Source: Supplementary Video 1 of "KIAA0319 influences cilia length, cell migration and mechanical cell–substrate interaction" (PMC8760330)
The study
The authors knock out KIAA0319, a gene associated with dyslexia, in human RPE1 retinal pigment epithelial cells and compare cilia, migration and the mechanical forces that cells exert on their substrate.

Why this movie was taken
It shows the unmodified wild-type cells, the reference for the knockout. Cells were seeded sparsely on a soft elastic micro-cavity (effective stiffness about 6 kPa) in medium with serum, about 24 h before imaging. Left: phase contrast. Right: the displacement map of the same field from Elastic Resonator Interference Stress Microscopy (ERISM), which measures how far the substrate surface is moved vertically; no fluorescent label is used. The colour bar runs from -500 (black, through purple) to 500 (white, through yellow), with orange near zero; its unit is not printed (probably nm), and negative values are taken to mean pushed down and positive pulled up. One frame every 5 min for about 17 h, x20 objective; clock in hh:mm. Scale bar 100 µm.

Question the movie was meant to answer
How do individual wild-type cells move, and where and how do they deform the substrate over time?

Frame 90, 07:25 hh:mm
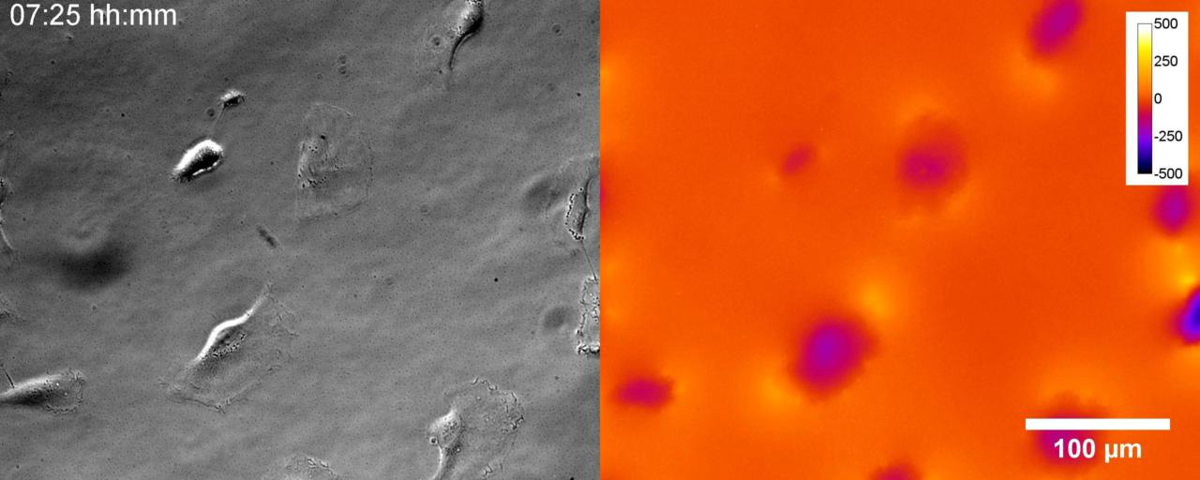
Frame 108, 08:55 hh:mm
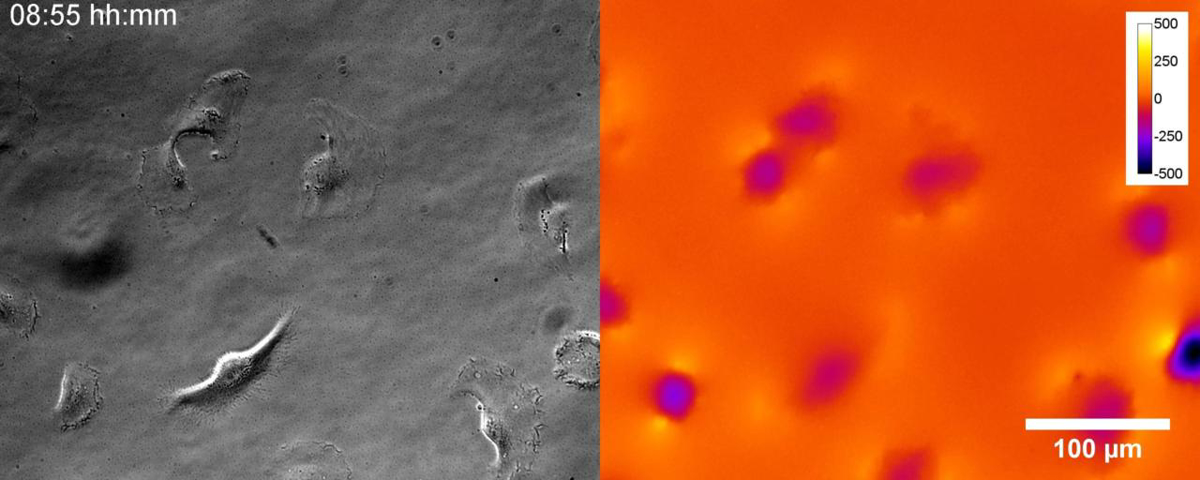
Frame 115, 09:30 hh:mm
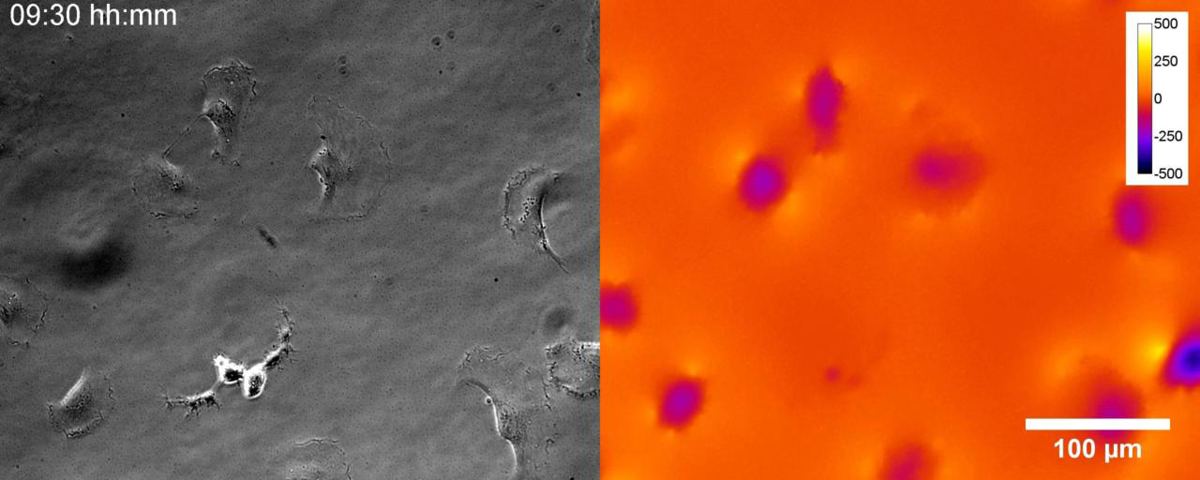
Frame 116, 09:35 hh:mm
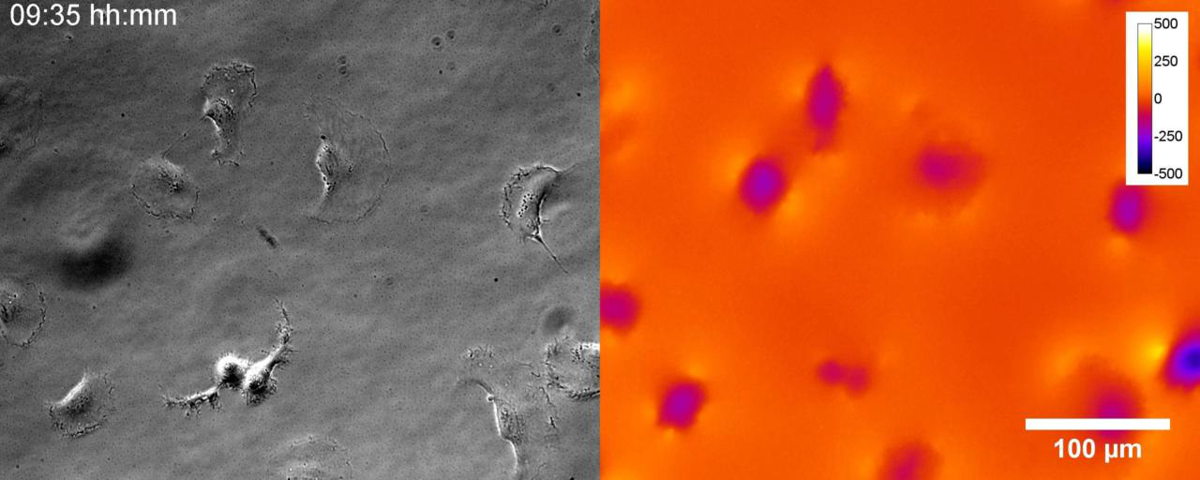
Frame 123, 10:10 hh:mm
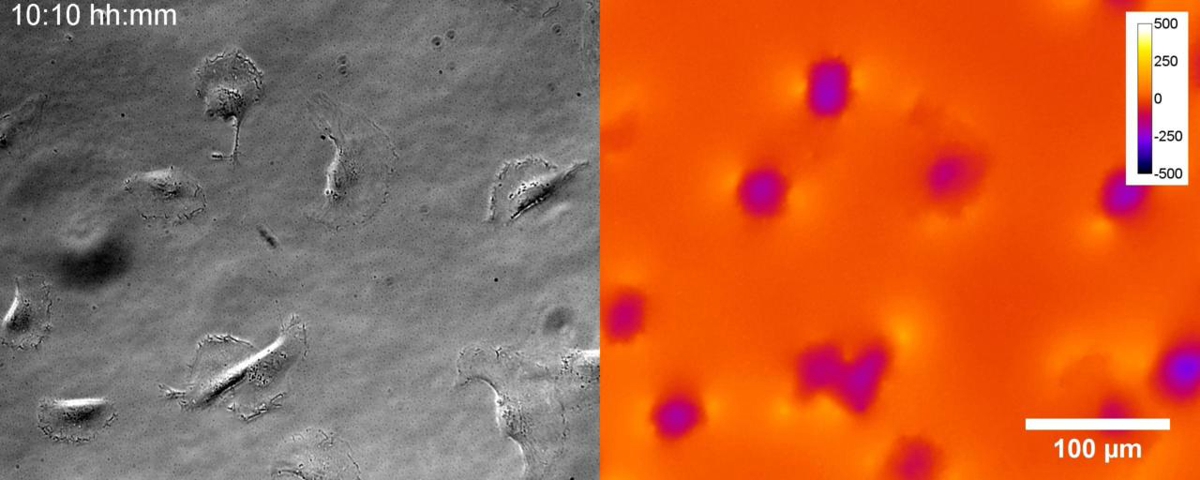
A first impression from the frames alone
An unpolarised, disc-shaped cell makes by far the deepest dent, and the dent eases as the cell spreads. Frames: the cell is round, ruffled on all sides and without a taut rear, yet its dent passes 340 units by 07:25 and reaches about 480 near 08:55, with unusually strong lift beside it. The dent then eases to about 380 and 265 as the cell flattens. A crawling cell with side anchors should give the strongest push if the transverse-bundle model explained depth. Inference: indentation depth may depend on compactness, cell height or a ring-like contractile array. The same total force on a smaller footprint would also give a deeper dent without greater contractility. A thin thread joins this cell to the crescent above at about 07:10-07:40, so it could be a recently separated sister from outside the field; this is a guess.

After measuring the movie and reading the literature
One wild-type cell dents its substrate unusually deeply
One normal cell, cut by the picture's edge, pushed the soft surface down deeper than any of the 23 other cells that could be followed, and the dent then halved in 90 minutes; its cause cannot be settled because the cell was never wholly in view and free of contact.

The test this finding most needs, dent volume against footprint for a cell fully in view and alone, cannot be made. Until frame 120 the dent minimum lies within about 7 pixels of the frame edge; when the dent is contained (frames 133-136) it already abuts a neighbour's. Doubling the visible half was tried and tested on 1,017 whole dents: its 5-95% error is 0.72-1.66, too coarse.

What is seen is still striking. Cells on this cavity pull inwards at their edges and press down under the body. One wild-type cell presses to at least about 500 nm, where the colour scale ends, then eases to about 230 by frame 126. None of 2,103 other detections passes 350, and the deepest of 23 interior tracks reaches 311. Other cells at the same border reach only 197, so the border does not make it. The full fall (ratio 0.46 in 90 min) is steeper than 99% of 495 overlapping wild-type windows; the first half hour (0.81) is within the usual range.

The description is partly wrong. A smooth bright edge faces the ruffles and lift is one-sided, so 'unpolarised' is not supported. The easing is not final: depth returns to about 319 at frame 148, with taut edges. A disc shape is therefore not required for a deep dent.

Why so deep? The visible volume alone, 220-227 µm³, is above the median of 138, but 5 of 23 tracks peak higher. Width at the peak looks ordinary. This leans towards stronger contraction, about 55%, but depth halved with little change in visible volume, which a footprint effect would also give. Contact with the neighbour coincides with most of the loss. Cause is untested: there is no label and one cell.

The sister-cell idea gained some ground. Re-spreading daughters overshoot in 1 of 3 divisions here and 3 of 5 in the knockout movie, one of these with possible neighbours in the box. The rest do not, and this cell's history is outside the field.

The paper (Figs. 3, 4, 5, S2, S5, S6 viewed) does not describe this cell, but plots wild-type means up to about 430 µm³, one wild-type cell drifting from about 370 to 150 µm³, and knockout cells that are smaller and stronger. Fig. S5A shows a rounded wild-type cell without such depth. PMC9189428 models central denting by a contracting network. This is a vivid single case of known variability.

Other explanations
1. Footprint effect (same load, smaller area): about 20% as the main cause. For: visible volume stays 195-227 while depth halves; mirrored half-depth area rises 664 to 853 (frames 108-126). Against: ordinary mirrored width at the peak. Both widths lie within the mirror error, so this is not refuted. Across 872 isolated interior wild-type detections, depth is weakly positive with half-depth area (0.25), not negative (repeated frames, descriptive).

2. Contact with the neighbour unloads the substrate: about 15% as the main cause of the easing. For: most of the loss (405 to 230) follows frame 114, when lamellae meet. Against: 498 to 405 comes first, and depth recovers to 319 while the cells remain linked.

3. Newly divided sister re-spreading: about 20%, may coexist with any other. For: thread to the cell above, frames 84-92; 1 of 3 wild-type divisions overshoots (31 to 310 to 199 nm, frames 88-102) and 3 of 5 knockout divisions do. Against: 2 of 3 wild-type and 1 of 5 knockout divisions show no overshoot; the event is outside the field; the thread may be a retraction fibre; the dent under this cell before frame 84 was shallow (66-200) but cut.

4. Podosome-like pushing patch: about 7%. For: Movie S5, Figs. 5, S5 and S6. Against: the dent is about 29 µm across at half depth (mirrored), whereas actin-dot features are about 2 µm wide and 20-30 nm deep after filtering.

5. Border or decoding artefact: about 5%. 0 of 102 other right-border detections exceed 197.

Percentages overlap.

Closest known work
Nearest: PMC8760330 (source; opened): same cells and method; already gives the spread and drift of dent volume and the deeper, smaller knockout cells. Left as new: only that one wild-type cell reaches knockout-like depth and loses half of it in 90 min.

PMC9189428 (opened at passages): monocytes on soft gels; a contracting network with a peripheral traction ring gives a central cell-wide indentation by buckling. Same: broad central dent, the idea behind 'ring-like contractile array'. Differs: cell type, traction method, actin label; untested here.

PMC12643016 (opened at passages): ERISM on fibroblasts; gold cavities go down under the cell body and up at the periphery by contraction; measures maximum displacement beside volume to separate local force from area.

PMC3762859 (opened at passages): 3D traction on thin substrates; background.

PMC2581916 and PMC7614879 (abstract excerpts only): traction during spreading; mitotic rounding and re-spreading.

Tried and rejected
Mirrored volume as proof of excess force, and 'loss before widening': both dropped as conclusions after the method's own error was measured. My earlier 'seen whole' for frames 147-149 was wrong: the dent still touched the border; the fully contained frames are 133-136. Automatic cell outlines merged cells with a blemish and missed lamellae, so no depth-against-cell-area plot. Lift columns in a check are contaminated by legend and scale bar; strong lift is stated by eye only. Knockout divisions D and E use boxes that can include neighbours. Track counts are of tracks, not proven distinct cells. Searches 24-26, 31-33 and 37 found nothing closer.

